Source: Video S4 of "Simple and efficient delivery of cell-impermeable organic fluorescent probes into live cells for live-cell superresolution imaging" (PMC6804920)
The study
The authors test peptide vehicles as a way to bring organic fluorescent probes that do not cross the cell membrane by themselves into live cultured cells, by adding probe and peptide to the medium together. They then image labelled organelles with structured illumination microscopy (SIM), a superresolution method.

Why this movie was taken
It is part of the live-cell SIM imaging of single organelles. Live human U-2 OS cells express SNAP-Sec61β, a tag placed on the endoplasmic reticulum (ER). They were incubated for 1 h with the peptide PV-1 (4 µM) and the dye probe SNAP-Alexa 488 (5 µM), which binds the SNAP tag. Green is the ER label. One panel, a small enlarged region of a cell. The printed clock runs from 00:00 to 06:00, read as min:s, over 91 frames, so about 4 s per frame; "7 frames/s" is taken to be the playback speed. The scale bar is probably 1 µm, as in the matching figure panel; the movie does not print its length.

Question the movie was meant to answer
How do the shape, arrangement and brightness of the labelled ER behave over several minutes of repeated SIM imaging?

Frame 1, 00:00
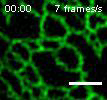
The peripheral ER of a living U-2 OS cell forms a single continuous membrane network here, a few micrometres inside the cell margin: narrow tubules meet mostly at three-way junctions and enclose polygons of cytosol. Sec61β sits in the ER membrane with its SNAP tag facing the cytosol, so this clear outline implies that SNAP-Alexa 488 reached the cytosol with PV-1's help, probably by uptake and escape from endosomes (PMC6944678), and bound the tag covalently.

In other work, reticulons and REEPs curve the tubules and atlastin fuses them at junctions, while motors and growing microtubule tips pull out new ones. Membrane tension and junction sliding then close or widen the meshes. The movie asks whether such remodelling continues, and whether the label lasts, through six minutes of repeated SIM exposure.

At the start, the network is well connected, with no swelling or breakup into vesicles. Open meshes over 1 µm across (if the bar is 1 µm) lie beside clusters of much smaller ones, which may be closely packed tubules or a small perforated sheet. One such cluster tapers to a point that seems to end free in the cytosol, and a separate tubule also ends bluntly; these could be growing or retracting tips, or tubules leaving the focal plane. Tubule width is near the SIM limit, so it does not give true diameter.

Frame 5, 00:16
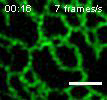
The ER is remodelling within seconds while staying connected, mainly by losing small meshes. At the left, the tubules that crossed a cluster of small polygons are gone by 00:08, leaving one larger opening. They may have slid into neighbouring tubules, retracted or left the focal plane; 4 s sampling cannot separate these.

Beside it, two nearly parallel tubules draw together. The small mesh between them narrows through 00:12 and is closed by 00:16, while the slit on the other side of the junction shrinks to a small hole. The bright node there probably holds membrane gathered from merged tubules. This fits junction sliding and ring closure, in which membrane tension shortens total tubule length; the kinked arm of the central loop also straightens.

The blunt tubule and the tapered tip barely move, so neither is growing or retracting quickly. Sec61β labelling shows no obvious fading, and the tubules have not fragmented.

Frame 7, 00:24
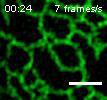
The ER keeps merging tubules, but it now also divides space anew, so the network is exchanging meshes rather than simply losing them. In the centre, the two strands around the small hole blur together at 00:20 and mostly form one bar between the upper and central loops by 00:24. Ring closure is nearly complete there, but a tiny hole remains at the bar's end. The neighbouring bright node fades to near tubule level, so its gathered membrane has probably spread into the adjoining tubules.

To the right, the slit beside the crossing narrows beyond clear view while the crossing itself opens into a mesh bordered by separate tubules. A crowded crossing splitting into three-way junctions would explain this. At the left, a strand descends from the bright junction and partly re-encloses the opening created by 00:08. Faint signal had lain along much the same line at 00:08 and 00:20, so a tubule returning to focus is as likely as a new one.

The central loop's upper right corner is dim in both later frames, so a brief break or focus loss remains possible. The tapered tip stays put.

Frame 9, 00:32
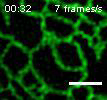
The ER gathers membrane at its central junction while the tubules around it straighten into three-way junctions. The small hole beside the merged bar shrinks at 00:28 and is no longer resolved at 00:32, leaving a patch several tubule widths across but no brighter than its neighbours. This could be a tiny sheet or tubules packed too tightly for SIM to separate.

At the lower left, a strand whose upper end looked free at 00:24 meets the bent tubule above it by 00:28 and runs straight from a three-way junction at 00:32. Tip contact followed by fusion, probably by atlastin, would explain this, although a dim link may already have existed. The mesh above it widens and its sides straighten, as expected under membrane tension.

The central loop's dim corner is continuous again, favouring focus loss or a quickly mended break. The tapered tip and blunt tubule hold still, but a small round mesh opens within the tapered cluster's base.

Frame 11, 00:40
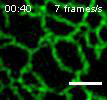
The ER moves its junctions and so passes area between neighbouring meshes. Around the tapered cluster, the small round mesh in its base grows into a tall opening by 00:40, while the mesh above and beside it shrinks to a small hole. The tubule dividing them swings steeper, its upper end shifting toward the upper junction, as junction sliding would produce; a faint strand remains near its old attachment. The cluster thins to a few tubules, yet its tip stays put, perhaps tethered.

At the central loop's lower corner, the three-way junction has slid inward by 00:36, then dims on both sides at 00:40; a break or focus loss could explain this. At the far left, a side wall has swung outward by 00:36 as its outer junction slides along a neighbouring tubule. The large mesh beside it widens and the narrow mesh beyond it is squeezed, so the two spaces stay separate.

The central patch resolves into strands around a small hole, favouring packed tubules or a perforated sheet over the solid sheet I suggested at 00:32. Sec61β labelling shows no clear fading.

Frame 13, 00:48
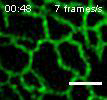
The ER resolves its crowded central junction into simple tubules. The vertical tubule and the central loop's side wall already meet a short bar at separate points by 00:44, and at 00:48 they form two clean three-way junctions, with the small hole gone. This quick untangling favours the packed tubules proposed at 00:40 and fits membrane tension shortening the network, with excess membrane probably flowing into adjoining tubules.

The loop's lower corner is continuous again at 00:44, so its dimming was focus loss or a quickly mended break. By 00:48 that junction has split in two, joined by a short link. At the upper right, the small mesh collapses into a dense crossing, from which a straight tubule emerges; its lower link to the tapered cluster becomes faint, perhaps detaching. The cluster's tip extends only slightly, if at all.

At the left, a faint strand appears above the curved tubule at 00:48, either newly formed or returning to focus. Sec61β labelling shows no clear loss.

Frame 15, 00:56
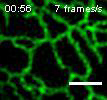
The ER adds a link on one side of the central loop while sliding junctions on the other. At the left, the faint strand seen at 00:48 is a clear arched tubule ending short of the loop at 00:52. By 00:56 it joins the loop's upper wall and encloses a narrow mesh. Tip growth followed by fusion, probably by atlastin, fits this order, though a dim end may have come into focus.

At the upper right, the loop's junction slides up to its neighbour by 00:56. The short link between them vanishes and the side wall straightens, as expected when tension shortens tubules. The adjacent four-way crossing loosens and splits around a small hole, probably into three-way junctions.

The straight tubule below that crossing now runs continuously into the tapered cluster, so the detachment I suggested at 00:48 looks wrong. The cluster ends as a single tubule with its tip nearly fixed. The inner wall near the loop's lower corner dims, leaving a possible break. Sec61β labelling persists.

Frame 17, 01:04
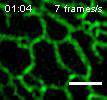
The ER undoes part of its recent remodelling: the junction that slid up into its neighbour by 00:56 splits again. The crowded node loosens at 01:00, and by 01:04 a short link joins two separate three-way junctions, so junction sliding is reversible here within seconds. Along the loop's upper wall, the two junctions also move apart. Motor or microtubule pulls, or changing tension in neighbouring tubules, could drive both shifts.

Elsewhere meshes contract. The slender mesh at the left shrinks to a small hole as its outer junction slides toward the loop, and the arch's link to the loop becomes faint. The tall opening in the tapered cluster closes by 01:04 as its two sides come together, probably by zippering.

Above the ringed crossing, a tubule now ends in a bright foot across a dim gap, suggesting detachment or focus loss. The tapered tip dims but hardly moves. The inner wall is continuous from 01:00, so the break suspected at 00:56 was focus loss or quickly repaired.

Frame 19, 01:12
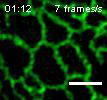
The ER resolves the ringed crossing at the upper right into simpler links, and a wider cytosolic space opens beneath it. By 01:08 the ring and the straight tubule running from it into the tapered cluster are gone. In their place are a stub ending short of its neighbour and a steeper tubule farther out. By 01:12 a thin bridge spans that gap, consistent with tip contact and fusion, though a dim tubule may have returned to focus. The footed tubule above rejoins the network by 01:08, so the detachment suggested at 01:04 was focus loss or soon reversed.

At the left, the small hole closes by 01:08. The thick strand then narrows toward the loop, probably as gathered membrane spreads. The link between the central loop's split junctions lengthens, extending the reversal seen at 01:04, and the inner wall straightens as its bright lower node evens out. The lower left wall's outer link dims, leaving a possible break. The tapered tip holds, and Sec61β labelling shows no clear loss.

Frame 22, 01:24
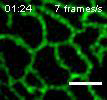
The ER hauls in the central loop's inner wall while straightening its upper wall. The V-shaped junction between them flattens into a straight tubule with a near-perpendicular branch by 01:24, as membrane tension would favour. The inner wall's foot stays in place through 01:20, then bends sharply toward the short cross-tubule, reaching its bright end only by a dim link at 01:24. The old segment down to the loop's lower corner is no longer clear; it may have detached or slid along the cross-tubule, though the scale bar hides part of this site. Membrane in the cross-tubule's bright patch has probably collected from such merging.

At the upper right, the bridge persists through 01:20 but shows a gap beside its neighbour at 01:24, suggesting detachment or focus loss. Tubules in the tapered cluster rearrange around a small new hole, while its tip holds.

The lower left link is continuous again, so the break suspected at 01:12 was focus loss or quickly repaired. Sec61β labelling persists.

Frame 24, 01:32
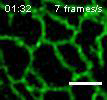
The ER clears the crowded region at the upper right, trading narrow meshes for one broad opening. The horizontal tubule there is no longer separate from the membrane above it by 01:28, where a dense patch with small holes remains; by 01:32 this has become a compact band. Upward zippering fits this sequence. The footed tubule meanwhile reaches the bridge stub through a dim link at 01:28 and meets the central loop almost directly at 01:32, as a sliding junction shortens the bridge. The gap at 01:24 was therefore brief or only focus loss.

The tapered cluster's small hole becomes triangular, then disappears, leaving mainly one tubule and a faint side strand. Its tip still holds, supporting the tethering I suggested earlier.

The inner wall stops short of the cross-tubule at 01:28 but runs into its bright end at 01:32, favouring a relocated attachment. Below, a small arch of tubule appears, newly formed or returning to focus. Sec61β labelling persists without clear loss.

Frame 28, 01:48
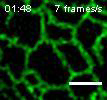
The ER straightens its crowded upper right corner, then bends a tubule beside it. By 01:36 the compact band has resolved into straight tubules meeting at clear three-way junctions, as tension would favour. The long diagonal tubule joining this corner is also straight, but it sags into the mesh at 01:44 and has a sharp, thickened corner at 01:48, shrinking that mesh. Bending against tension suggests a local pull, perhaps from a motor or an emerging branch, though no new tubule has formed.

At the lower left, an angular mesh rounds into a ring at 01:40, then contracts as its junctions shift. The bright bead on the central loop's outer link disperses by 01:36, probably as membrane spreads.

The cross-tubule's inner end shows a link toward the loop's lower corner at 01:48, so the segment I thought might have detached at 01:24 may instead have been shortened by junction sliding. Gaps at 01:40 in the upper and inner walls are closed by 01:44, so they were brief breaks or focus loss. The tapered tip holds, and Sec61β labelling persists.

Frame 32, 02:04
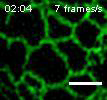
The ER links the tapered cluster to the central loop, closing off a space that had stayed open between them. From 01:52 the loop's outer corner is drawn into a short spur pointing toward the cluster, and the two are still separate at 02:00. By 02:04 a short bridge with a bright node spans the gap, and small, irregular meshes lie beneath it. Extension from the loop toward the cluster's side followed by fusion, probably by atlastin, would fit, but the final step falls within one 4 s interval, so a dim strand returning to focus is not excluded. The cluster's blunt tip remains near its old position.

At the upper right of the loop, the bent tubule's corner meets the vertical tubule by 01:52, enclosing a small hole. The hole shrinks at 01:56 and is gone by 02:00, and the bend has largely straightened by 02:04. Upward zippering under tension would explain this and suggests that the pull I proposed at 01:48 was transient. The vertical tubule's foot slides away from the loop's left wall.

At the left, the bright junction thins, leaving a short blunt stub. Sec61β labelling persists.

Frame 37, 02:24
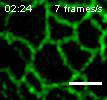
The ER keeps the link formed at 02:04 and tightens the network around it, which supports a real fusion over a strand returning to focus. By 02:08 the small meshes beneath the bridge are gone and one tubule runs straight from the tapered cluster to the cross-tubule. That cross-tubule then shortens mainly after 02:12, drawing its two end junctions into an X-shaped crossing by 02:20. Sliding junctions under tension would explain this. The mesh below narrows too, and four-way crossings here have tended to split again.

The bridge's upper end separates from the tapered tubule, joining the horizontal wall by 02:24, while the blunt tip stays nearly fixed.

Along the central loop, the vertical tubule's foot forms a three-way junction by 02:08. The left wall moves inward and shortens by 02:24 as its two junctions approach. The left stub is shorter, probably retracting, and a faint strand below the arch may be new or returning to focus. The wall above the bridge gaps at 02:12, closes at 02:16 and dims again, so breakage is uncertain. Sec61β labelling persists.

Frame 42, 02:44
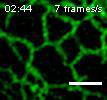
The ER splits the X-shaped crossing, as I expected at 02:24. The bridge's upper junction slides along the horizontal wall toward the central loop within 4 s. By 02:32 the bridge and inner wall meet farther up, joined to the old crossing by a single stem. The mesh above shrinks over the same frames, consistent with tension zippering two tubules into one, and the stem lengthens further to 02:44. The small arch beside the crossing opens by 02:28, leaving a short stub.

The link above the horizontal wall is continuous at 02:32 but only a faint strand at 02:40 and 02:44, so it has thinned or tilted out of focus without clearly breaking. The corner it joins meanwhile straightens into a diagonal, as if the link now pulls less there, and the mesh beneath widens again.

At the left, the faint strand joins the arch to the loop by 02:32, then gaps near the loop at 02:44. It starts where the stub stood, so the stub may be its base, not a retracting tip. The lower left meshes crowd into a dense patch. The tapered tip holds. Sec61β labelling persists, though tubules now average about 7% dimmer than at the start.

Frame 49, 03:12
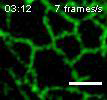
The ER swaps neighbours at the central loop's upper wall, in what resembles the T1 exchange of foams, a step also described for ER networks in other cells (PMC11494354). Until 02:56 a short link joins two three-way junctions and separates the triangular mesh above from the loop below, nearly collapsing into a crossing at 02:52. By 03:04 the vertical tubule meets the mesh's diagonal side directly, and a new link runs crosswise beneath that junction. Junction sliding through an unstable four-way crossing, driven by tension, explains this without tubules breaking or tips growing.

The faint link seen at 02:44 is clearly continuous at 02:56 and again at 03:12, with the corner bent toward it, and dims between, so it persists as a thin or tilted tubule that still pulls.

At the lower left, the dense patch opens into a ring by 03:04, then narrows into slender strands above a bright node. From 03:08 a gap separates that node from the loop's lower wall, which stays joined to a tubule running outward below it. The left strand reaches the loop as a thin, beaded thread. The tapered tip draws back slightly. Sec61β labelling persists but is about a tenth dimmer than at the start.

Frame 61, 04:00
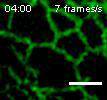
The ER completes the neighbour exchange seen at 03:12: the short new link beneath the vertical tubule lengthens, mainly through 03:36, so its two three-way junctions move apart instead of falling back into a crossing. The mesh to its right widens into a clear pentagon, and from 03:36 its outer junctions slide away from the loop, shortening the horizontal wall. This fits tension moving junctions and passing area between meshes. The link above that wall brightens and now persists. By 04:00 the upper right junction is thicker, probably with membrane gathered as the tubule beneath it shortens.

The central loop's lower wall meets the bright node from 03:20, so the gap I noted at 03:12 was brief or focus loss. The left wall's foot shifts outward, meeting the beaded strand in a V, while its lower stretch alternates between joined and gapped; breakage remains uncertain. Sec61β labelling still outlines the network, but tubules are now about 17% dimmer than at the start. The label is probably bleaching, since the tubules thin very little and the wider ER of this cell fades too.

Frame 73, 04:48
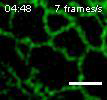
The ER shortens the link made by its neighbour exchange without undoing the exchange, so the completion I described at 04:00 was not a resting state. The link holds its length through 04:32. By 04:36 the vertical tubule has swung toward the left, and at 04:40 a short spur and a tiny mesh lie at its foot. Both are gone at 04:48, when a shorter link remains. A brief sideways pull, perhaps by a motor, followed by zippering would fit.

The upper mesh rounds as the thick link at its right corner shortens, and two junctions nearly merge into one crossing, as expected from sliding under tension. The pentagon's lower corner changes from a V to a bend beside a straight tubule, with a dim join.

At the left, the beaded strand's upper end meets the outer wall after 04:40, probably by tip fusion or refocusing, and closes a small triangle. Its lower stretch still alternates between joined and gapped, so breakage stays uncertain. Sec61β labelling has faded further, to a little over three quarters of its starting level.

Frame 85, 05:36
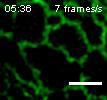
The ER shrinks the upper mesh and passes its area to the pentagon below. From 04:52 the near-crossing at the mesh's right corner draws out into a link, again separating its junctions. The mesh's open area halves by 05:00, within 12 s, and it is a small, flattened opening by 05:36. Sliding junctions under tension would do this, although the stem beneath it lengthens and shortens rather than changing steadily.

At the left, the small triangle collapses by 05:04, probably by zippering. The loop's upper wall fades to background between its left corner and the vertical tubule's foot around 05:04–05:16, then is continuous again by 05:32: a mended break or a strand lost to focus. The left wall, still broken at 05:12, runs as one thin strand to the lower node by 05:28. The outer tubule that met this corner ends bluntly from 05:20 and draws back by about 0.1 µm, suggesting detachment.

The inner wall thins at 05:20 and is gapped at 05:28 and 05:36, leaving stubs at both ends; it may have broken. The loop's lower wall also flickers. Weak signal is partly lost in this compressed file, so focus loss or bleaching remains possible for all these gaps. Thicker tubules stay clear, at about three quarters of their starting Sec61β signal.

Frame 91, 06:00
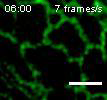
The ER keeps reshaping to the end of the recording, and the inner wall I thought might have broken at 05:36 has probably survived as a very thin tubule. It is continuous at 05:40, gapped from 05:44, and faintly continuous again at 06:00 along the same line between the same stubs, so focus or weak label explains the gaps better than repeated scission and repair. The loop's lower wall, already faint, sinks to background by 05:48 and does not return, so the loop now looks open there.

The upper mesh changes shape but no longer shrinks: by 05:52 its angular lower wall has straightened into a diagonal, leaving a small triangle of about the same area, as tension straightening a tubule would do. At the left, the outer tubule's blunt end advances back toward the loop's corner, mainly by 06:00. This reverses the slight retraction seen earlier, though a small gap remains, so fusion is not shown.

The left wall and lower pentagon flicker more, so bleaching could be eroding the thinnest strands. Thicker tubules still show Sec61β labelling clearly after six minutes, at about three quarters of the starting signal, without vesiculation or general collapse.

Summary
The peripheral ER is a continuous membrane network whose three-way junctions keep moving. In other cells, reticulons and REEPs curve the tubules, atlastin fuses them, and motors or microtubule tips pull them out. Here, SNAP-labelled Sec61β outlines narrow tubules around polygons of cytosol near the cell margin.

Crowded small meshes are lost early (00:08–00:48), as neighbouring tubules merge and junctions slide, probably under membrane tension. New links also form: an arched tubule joins the central loop by 00:56, and a bridge reaches the tapered cluster by 02:04, after a spur had pointed that way since 01:52. Other steps reverse, such as a merged junction that splits again by 01:04. An X-shaped crossing forms by 02:20 and soon splits. Between 02:44 and 03:12, meshes swap neighbours at the loop's upper wall. Later the upper mesh shrinks as the pentagon below it grows, fastest between 04:48 and 05:00.

By 06:00 the ER here has fewer, larger meshes, and detectable tubule length has fallen by about 40%. Its thick tubules remain clear, but several thin walls look gapped.

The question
The movie answers the question clearly for arrangement and brightness, and partly for shape. Comparing 00:00, 00:48, 01:32 and 02:44 shows the ER rearranging within seconds to minutes without swelling or general collapse. The label therefore stays usable for following this remodelling under repeated SIM.

The label does fade. Typical tubule signal holds within about 4% until 02:24, then falls about 7% by 02:44, 17% by 04:00 and 23% by 04:48, where it levels off. The printed text keeps its brightness, and the wider recording of the same cell fades by about a fifth, so bleaching is the likely main cause. These are display values, so the percentages are approximate. Apparent tubule width stays near 0.13 µm (if the bar is 1 µm), which argues against a large loss of focus, but it lies near the SIM limit. In thin walls, bleaching, local focus loss, thinning, file compression and real breaks cannot be separated. Without an unexposed control, an effect of light on the ER cannot be excluded.

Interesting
1. The network coarsens from 00:00 to 06:00, by about 40% of detectable length here but only about 18% over the wider view by the same criterion. The strongest losses lie near the cell margin. I am fairly sure the change is uneven; part of it is thin strands fading below detection. In a model of ER networks, density balances tension-driven shrinkage against new tubule growth (PMC11494354), so fewer tubules may be reaching this margin. Vary light dose and count new tubules at margin and interior, with nocodazole to test microtubule-driven growth.

2. Junctions seem to exchange neighbours through a short-lived crossing (02:44–03:12), as in a foam's T1 exchange and as proposed for ER in other cells (PMC11494354). This could rewire the ER without breaking or fusing tubules. Confidence is moderate, because 4 s sampling could miss fusion. Image faster in three dimensions, with atlastin inhibited.

3. The tapered cluster's tip stays within about 0.3 µm for six minutes while its base is remodelled repeatedly. It may be tethered to a microtubule, another organelle or the plasma membrane. The wider view, which also shows what lies beyond this field's edge, supports the near-fixed position; tethering is a guess, as the tubule may leave focus there. Co-image those structures and contact-site proteins, then disrupt the candidates.

